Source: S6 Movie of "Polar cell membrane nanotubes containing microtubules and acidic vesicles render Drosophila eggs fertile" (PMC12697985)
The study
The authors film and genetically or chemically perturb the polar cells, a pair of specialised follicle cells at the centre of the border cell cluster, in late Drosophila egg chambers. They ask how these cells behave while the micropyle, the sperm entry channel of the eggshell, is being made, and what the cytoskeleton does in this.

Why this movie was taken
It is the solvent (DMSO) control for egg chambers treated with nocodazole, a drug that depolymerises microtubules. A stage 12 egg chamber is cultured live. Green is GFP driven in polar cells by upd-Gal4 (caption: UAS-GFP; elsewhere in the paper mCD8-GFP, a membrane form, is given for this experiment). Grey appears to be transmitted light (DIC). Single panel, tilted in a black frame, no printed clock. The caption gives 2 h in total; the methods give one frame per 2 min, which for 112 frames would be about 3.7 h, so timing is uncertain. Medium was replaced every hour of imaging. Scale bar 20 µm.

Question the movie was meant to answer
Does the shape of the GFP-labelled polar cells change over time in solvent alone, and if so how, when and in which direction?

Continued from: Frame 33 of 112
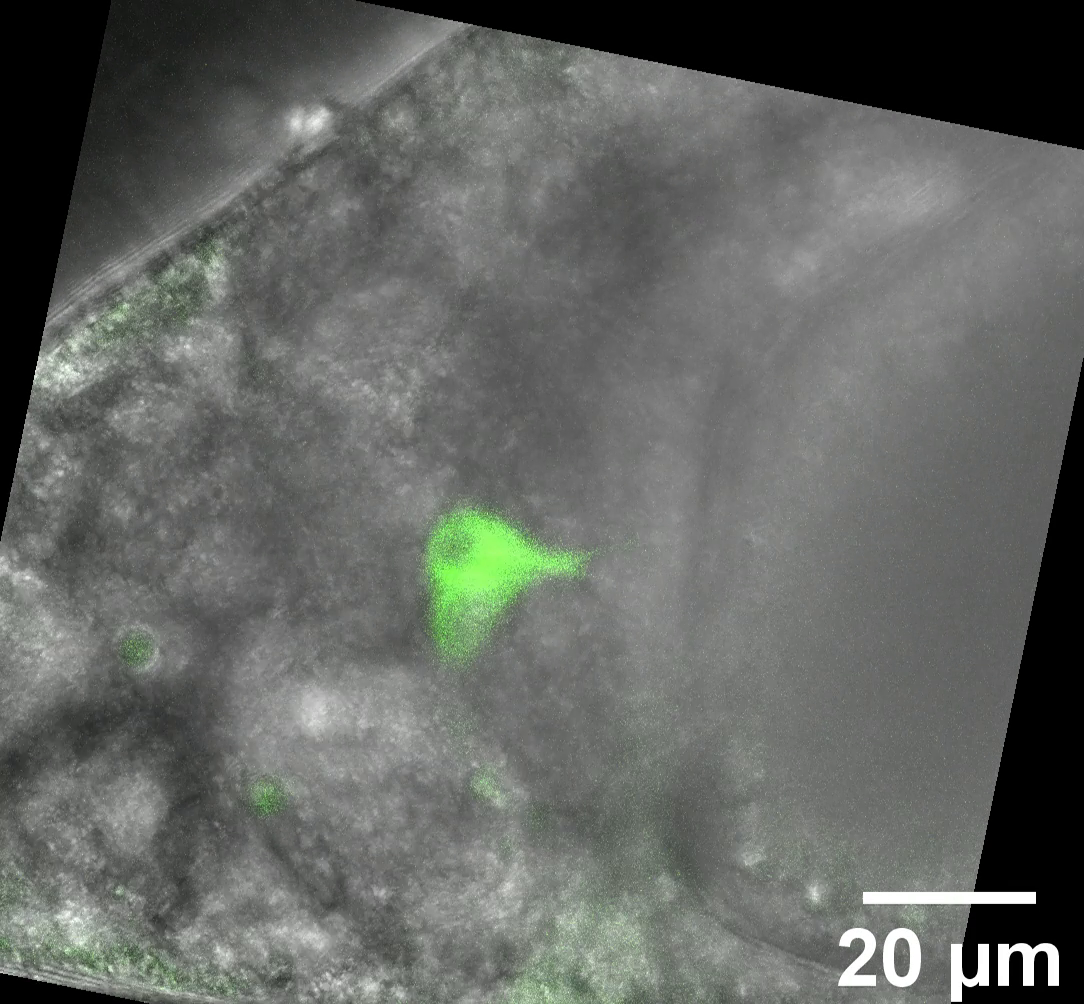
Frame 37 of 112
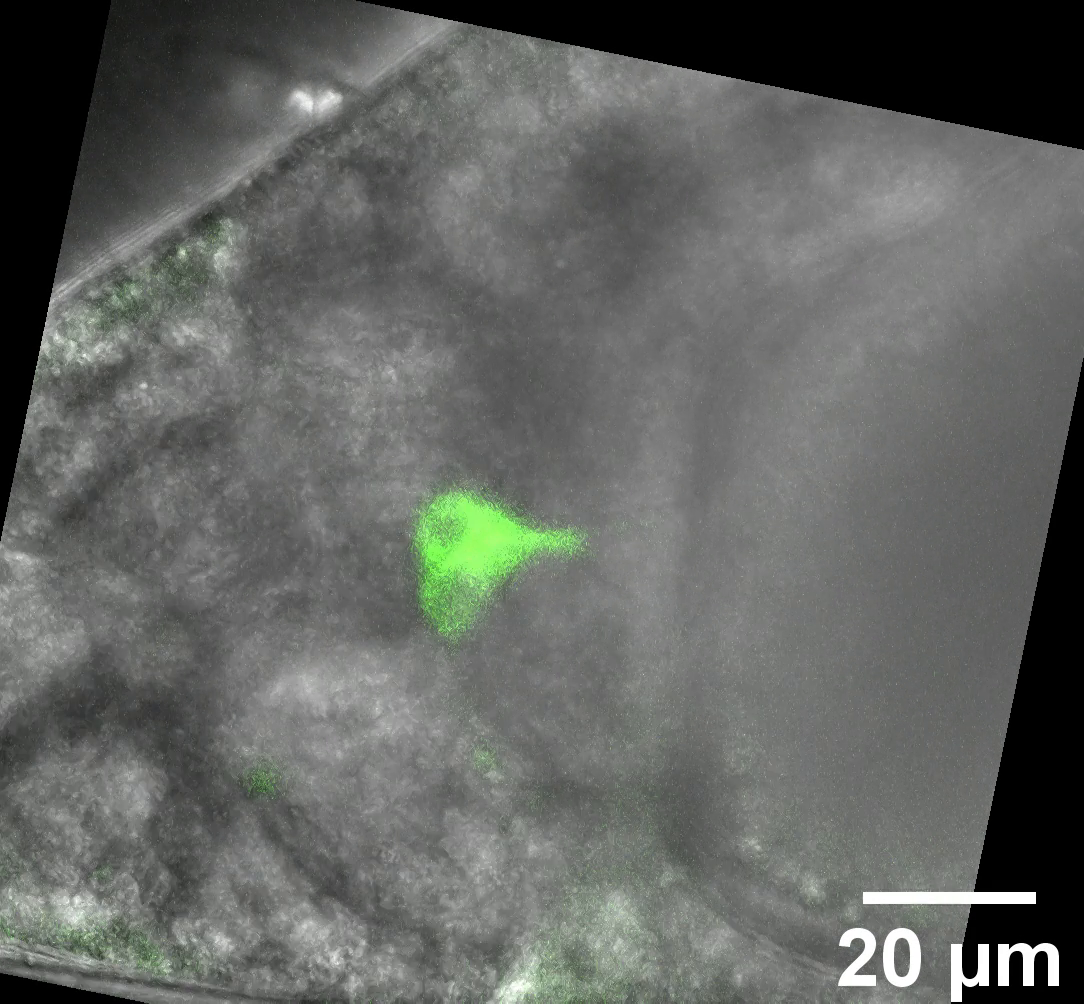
The polar cells hold their process at nearly constant length, while the drawn-out cell regains a rounder outline. The solid process ends 19 to 20 µm from the rear of the pair, against about 19 µm before, which is within edge uncertainty, and the faint strand still continues ahead of it for up to about 10 µm. Across the process axis the pair still spans about 17 to 18 µm. The dimmer cell now shows a brighter rim around a darker centre, probably its nucleus, so its earlier dimming was more likely a change of optical slice than lost GFP. Both probable nuclei remain behind the process, which keeps its aim at the oocyte, consistent with stable cytoskeletal support.

The pair and a marker at the chamber edge shift about 2 µm in broadly the same direction, so this is mostly drift. Among the nurse cell remains, one round GFP-channel body fades over two frames along with its transmitted-light outline. It probably left the focal plane as the tissue shifted, though clearance is possible. Contact with the oocyte is still not shown.

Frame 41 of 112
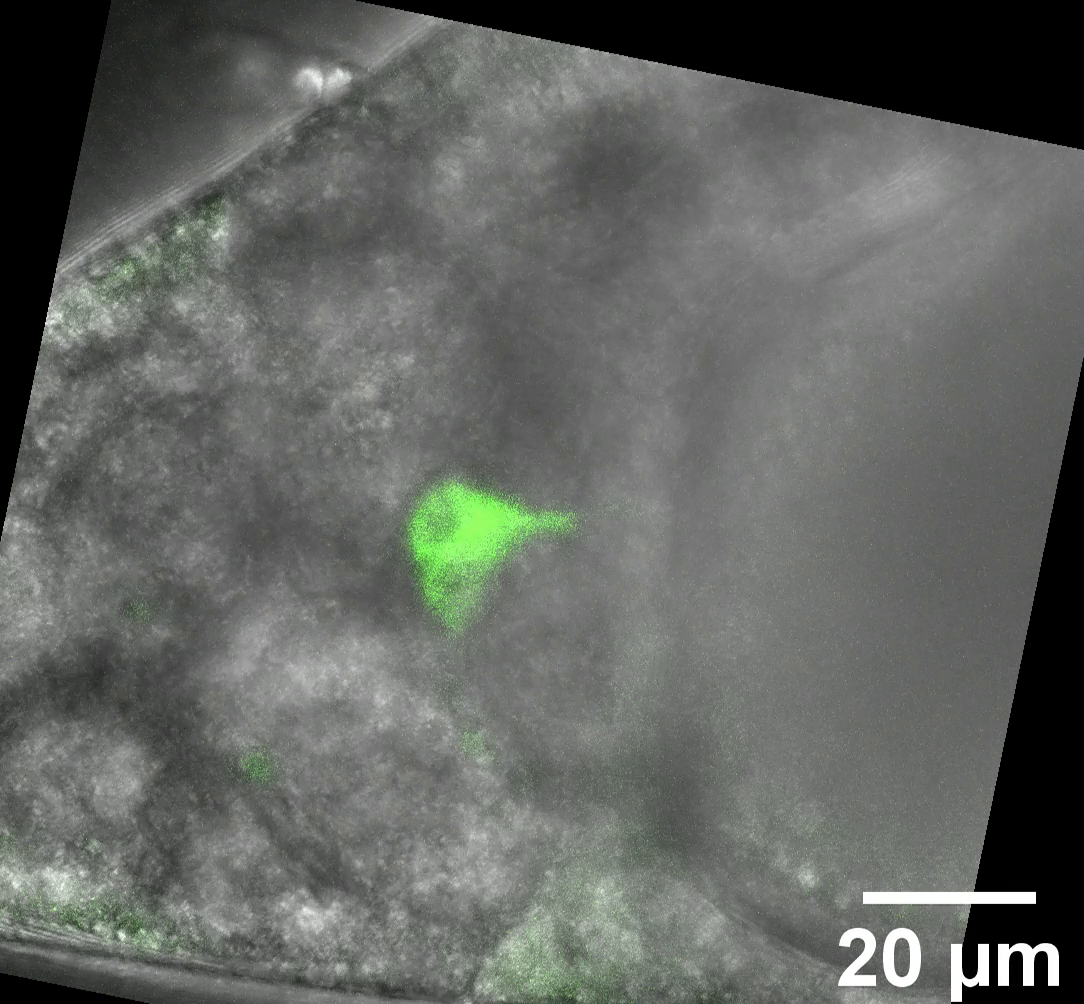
The polar cells hold their process without lengthening it, so this stretch looks like maintenance rather than growth. The pair still measures 19 to 20 µm from rear to tip and about 17 to 18 µm across. The shaft looks slightly slimmer and more sharply set off from the body, but this is within edge uncertainty. Ahead of it, the faint strand runs on along the same line into the brighter layer bordering the oocyte, close to the oocyte boundary about 11 µm from the thick tip. This steady aim fits continued cytoskeletal support, although no filaments are labelled.

The dimmer cell briefly shows a rounded rim around its probable nucleus at frame 38, then ends in a narrower point by frames 40 to 41. The recovery of a rounder outline noted at frame 37 was therefore not sustained. Small tilts or pressure from deforming neighbours could both produce this, while the brighter cell and its nucleus stay stable.

The pair moves about 2 µm together with nearby GFP-channel bodies, so it is again being carried by its surroundings, not migrating. Another faint body among the nurse cell remains comes and goes, probably through focus. The strand is too dim to show whether it touches the oocyte.

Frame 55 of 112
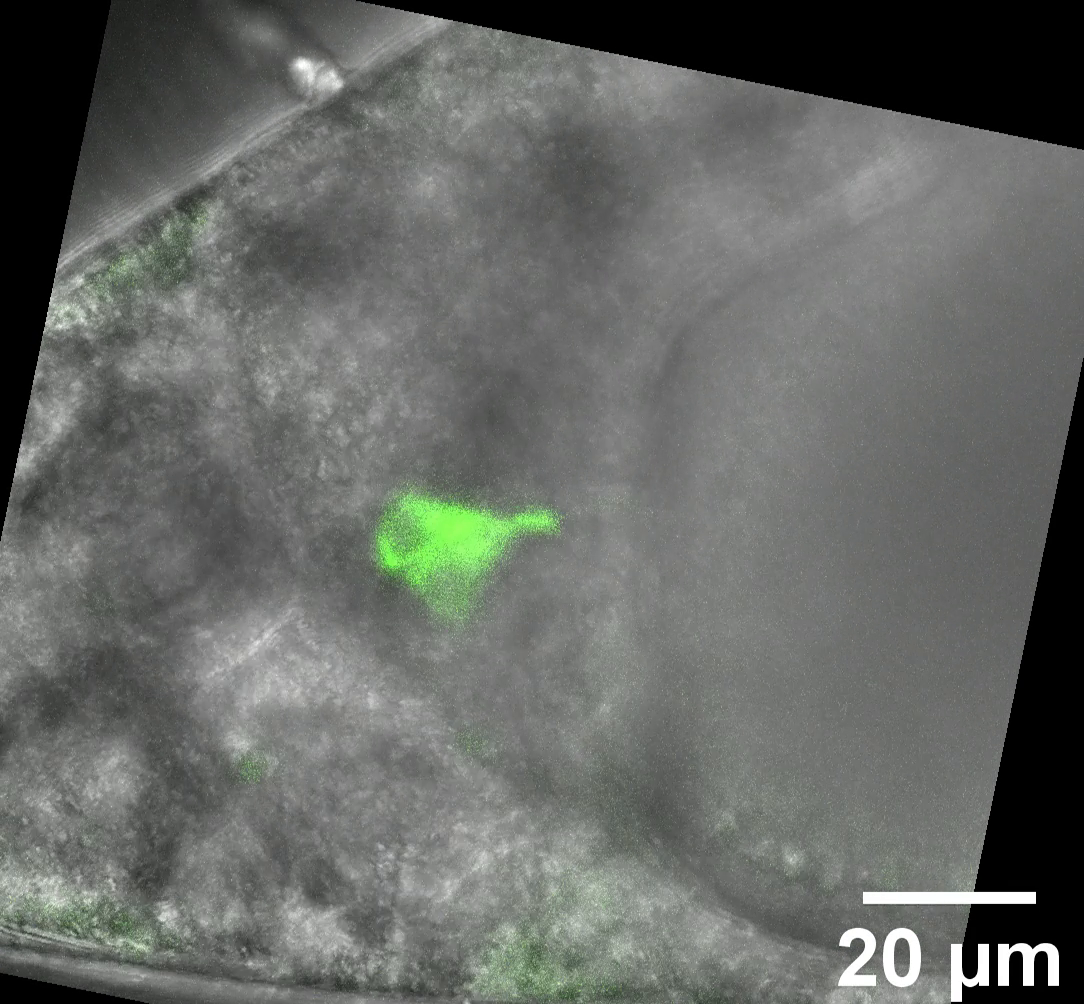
The polar cells lengthen modestly as their rear body is drawn back while the tip keeps its place relative to the oocyte. Mainly between frames 45 and 50 the pair goes from 19 to 20 µm rear to tip to about 21 µm, and its width falls from 17 to 18 µm to about 16 µm. The slender shaft stays near 6 to 7 µm. The rear moves about 3.5 µm away from the oocyte. The tip retreats by about 2 µm, but the oocyte front recedes the same way by about 2.5 to 3 µm, so the thick tip stays roughly 10 µm from it. Pulling or squeezing by remodelling nurse cell remains could stretch the body this way, but a tilt is also possible.

The faint strand persists and is plainest at frames 52 to 55, crossing most or all of that gap. It may tie the tip to the tissue at the oocyte front, but actual contact cannot be resolved.

The brighter cell keeps its probable nucleus near the rear and gains an angular back corner. The dimmer cell loses its clear nuclear outline after frame 43 and becomes a short, faint taper, probably sloping out of focus. Two GFP-channel bodies in the nurse cell remains move less than 1 µm, so uniform drift cannot explain the pair's displacement.

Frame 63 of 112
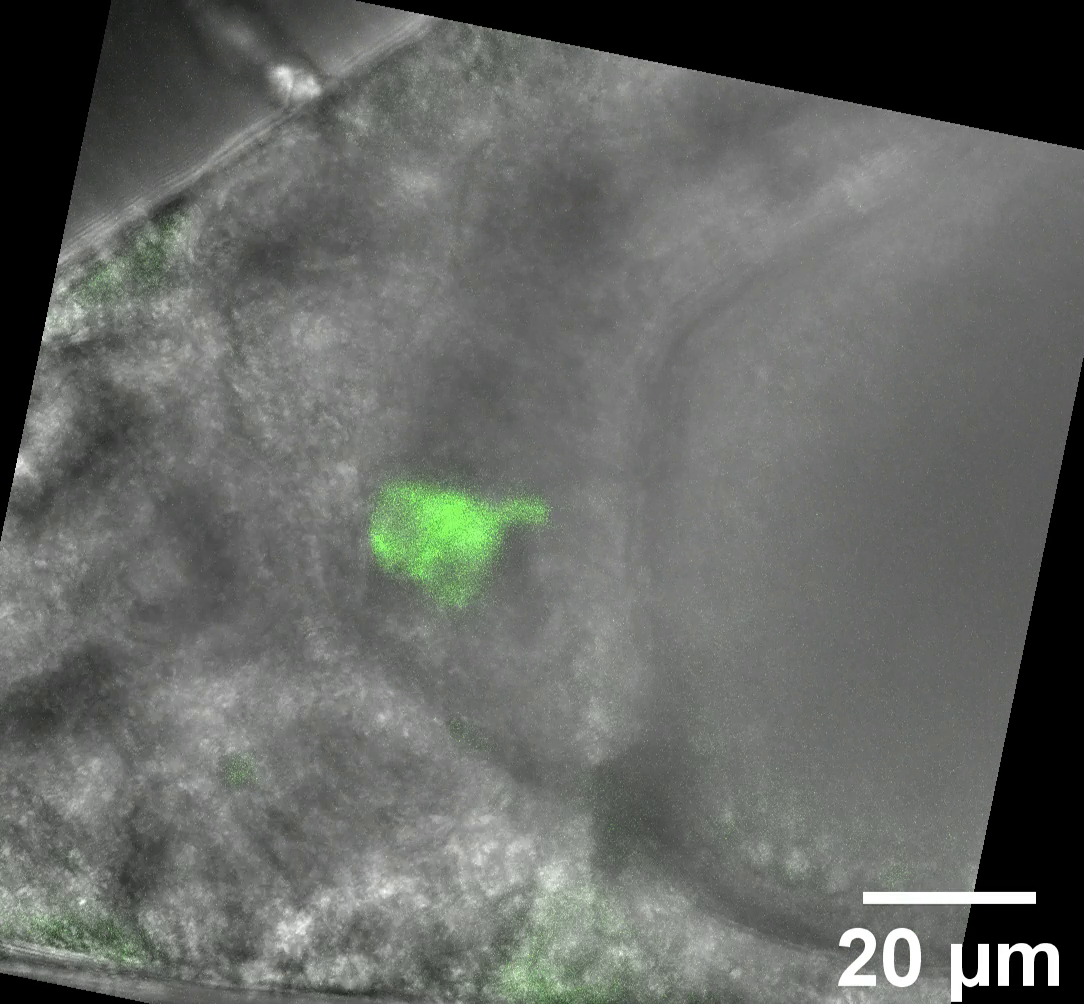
The polar cells keep a process of nearly constant length while the body behind it becomes compact and blocky. The pair still spans 20 to 21 µm from rear to tip, with a shaft of about 5 to 6 µm and a body about 15 to 16 µm across. The sloping shoulder at the process base gives way to a blunter front, with the shaft leaving from one corner. Cortical tension or pressure from deforming nurse cell remains could gather the body this way. The stretching described at frame 55 therefore does not continue, while the process and the faint strand ahead of it persist, consistent with stable cytoskeletal support.

GFP also falls from saturation, most clearly in the shaft, so some shape change may come from defocus or bleaching. The dimmer cell now differs less from its partner, which argues against selective GFP loss there.

The pair, a nearby GFP-channel body and the chamber edge all shift away from the oocyte by about 1 to 2 µm, which is probably drift. Sideways, however, the pair moves about 1 µm one way and the other two about 1 µm the other way, so the polar cells are also displaced relative to the periphery. The oocyte boundary stays roughly 10 µm ahead of the thick tip.

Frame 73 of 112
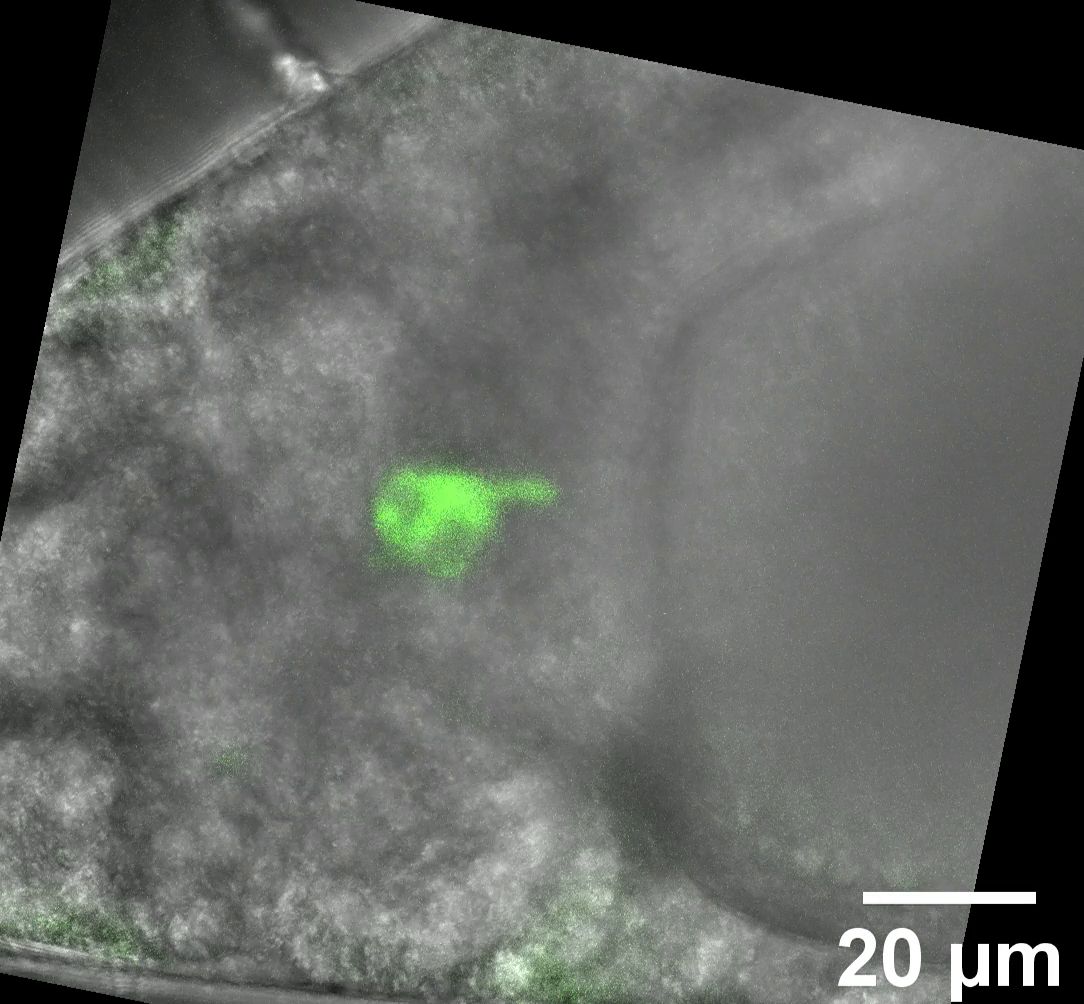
The polar cells hold their polarity while the body rounds up behind a longer-looking process. The straight shaft now measures about 7 µm, against 5 to 6 µm before, but the pair gains less than 1 µm from rear to tip, reaching about 21 µm. Its width falls from about 15 to 13 µm as the dimmer cell loses its pointed outline. Most of the apparent lengthening therefore comes from the body drawing in at the process base, perhaps through cortical tension, or from a changed focal plane, rather than from clear tip growth.

From about frame 68, a dim round area reappears in each cell, probably the two nuclei, both still behind the shaft. The shaft's GFP also brightens again, so the fall at frame 63 was mainly defocus, not bleaching. The faint strand ahead of the shaft does the opposite, weakening from about frame 64 until it can hardly be followed. It may have left the focal plane or withdrawn, and a single optical slice cannot tell which.

The pair shifts sideways by up to 2 µm, partly with its surroundings, while the nurse cell remains change texture unevenly. The oocyte boundary still lies 10 to 12 µm ahead of the shaft, so the gap is not closing.

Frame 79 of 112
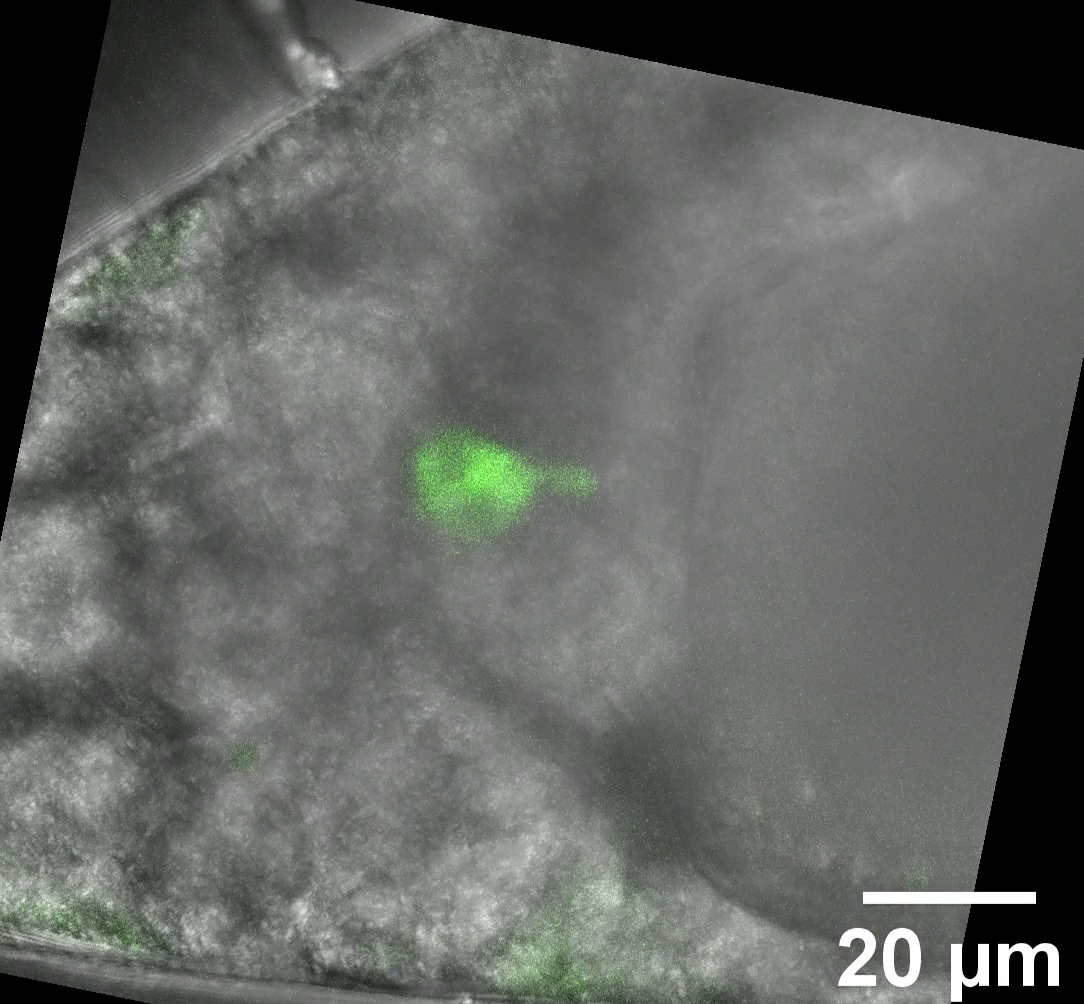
The polar cells hold their process at constant length while the pair is carried toward the oocyte and swings behind its tip. The pair still measures about 21 µm from rear to tip and 13 to 14 µm across, with a shaft near 7 µm. Rear and tip advance together by 4 to 5 µm, steadily over the interval, so this is displacement rather than extension. The oocyte front moves the same way by 3 to 4 µm, leaving a gap of about 11 µm, but the chamber edge and a GFP-channel body among the nurse cell remains move only 1 to 2 µm.

The body also slides about 4 µm sideways while the tip shifts only about 1 µm that way, so the process axis turns by roughly 13° and the shaft now leaves from the middle of the body. The oocyte front and periphery barely share this sideways motion. Deforming nurse cell remains probably push the body, with the tip held more firmly near the oocyte front, but a slight roll is possible.

The body slopes more evenly into the shaft, whose base looks thinner and dimmer than its blunt end. The probable nuclei blur as polar-cell GFP weakens, most sharply in the shaft, while the GFP-channel body stays visible. Defocus is the likelier cause, though bleaching is not excluded.

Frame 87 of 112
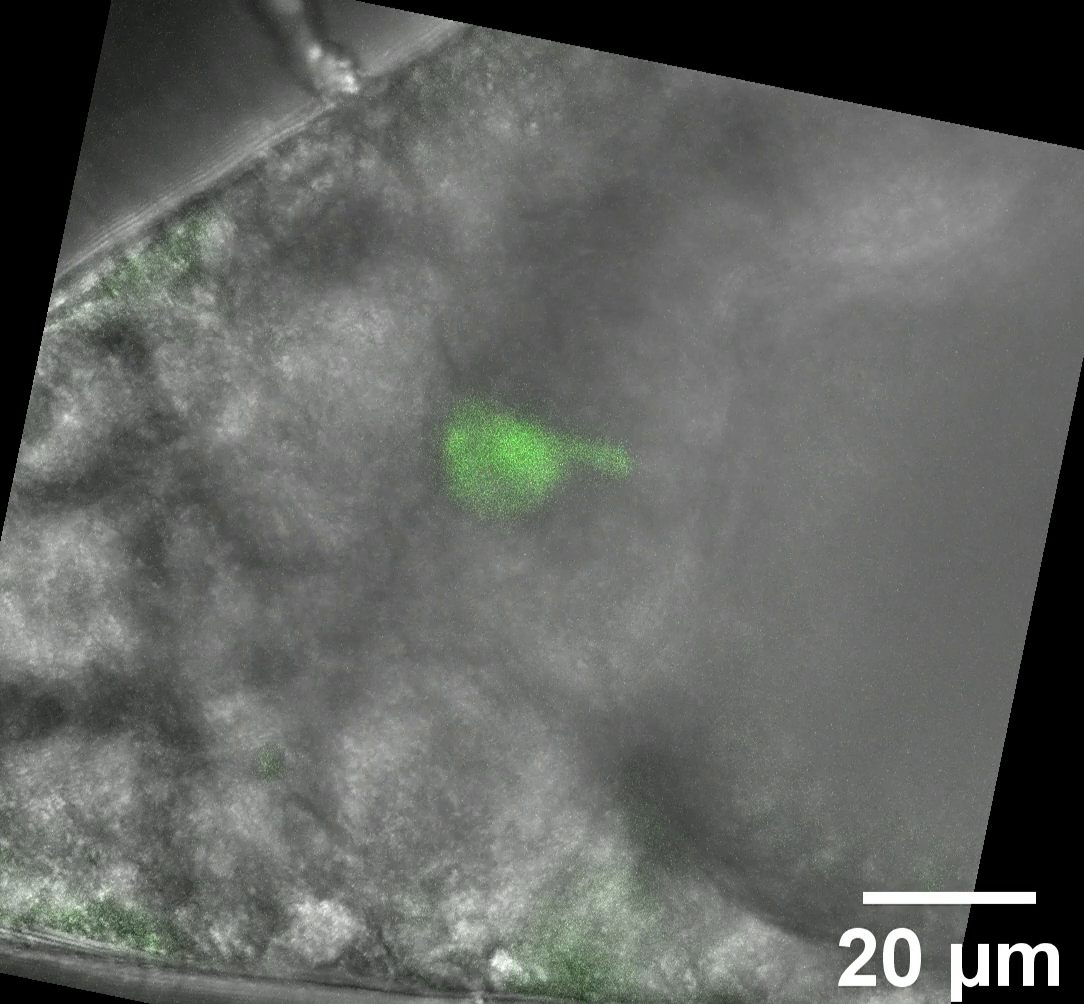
The polar cells keep their process and may reach slightly further with it, but most of their movement is passive. From frame 79 to 82 the whole pair is carried about 2.5 µm toward the oocyte without lengthening. The rear then nearly stops, while the tip advances another 1 to 2 µm, mainly between frames 84 and 86. The pair ends near 22 µm long against 21 µm before, still about 14 µm wide, so growth is suggested, but the gain is close to the edge uncertainty. The oocyte front moves forward by about as much as the tip, so the gap does not close.

The shaft, now 7 to 8 µm, angles a little more to one side. Its base is still slightly dimmer than its end, but less distinctly than at frame 79.

The chamber edge and a GFP-channel body in the nurse cell remains move about 1.5 to 3 µm the same way, but the pair's sideways shift of roughly 2.5 µm is not shared. Nearby remains become separated by clearer clefts, so local deformation may push the pair. Its GFP dims further as the oocyte boundary blurs, which favours defocus over bleaching and makes the remaining gap, roughly 11 µm, harder to measure.

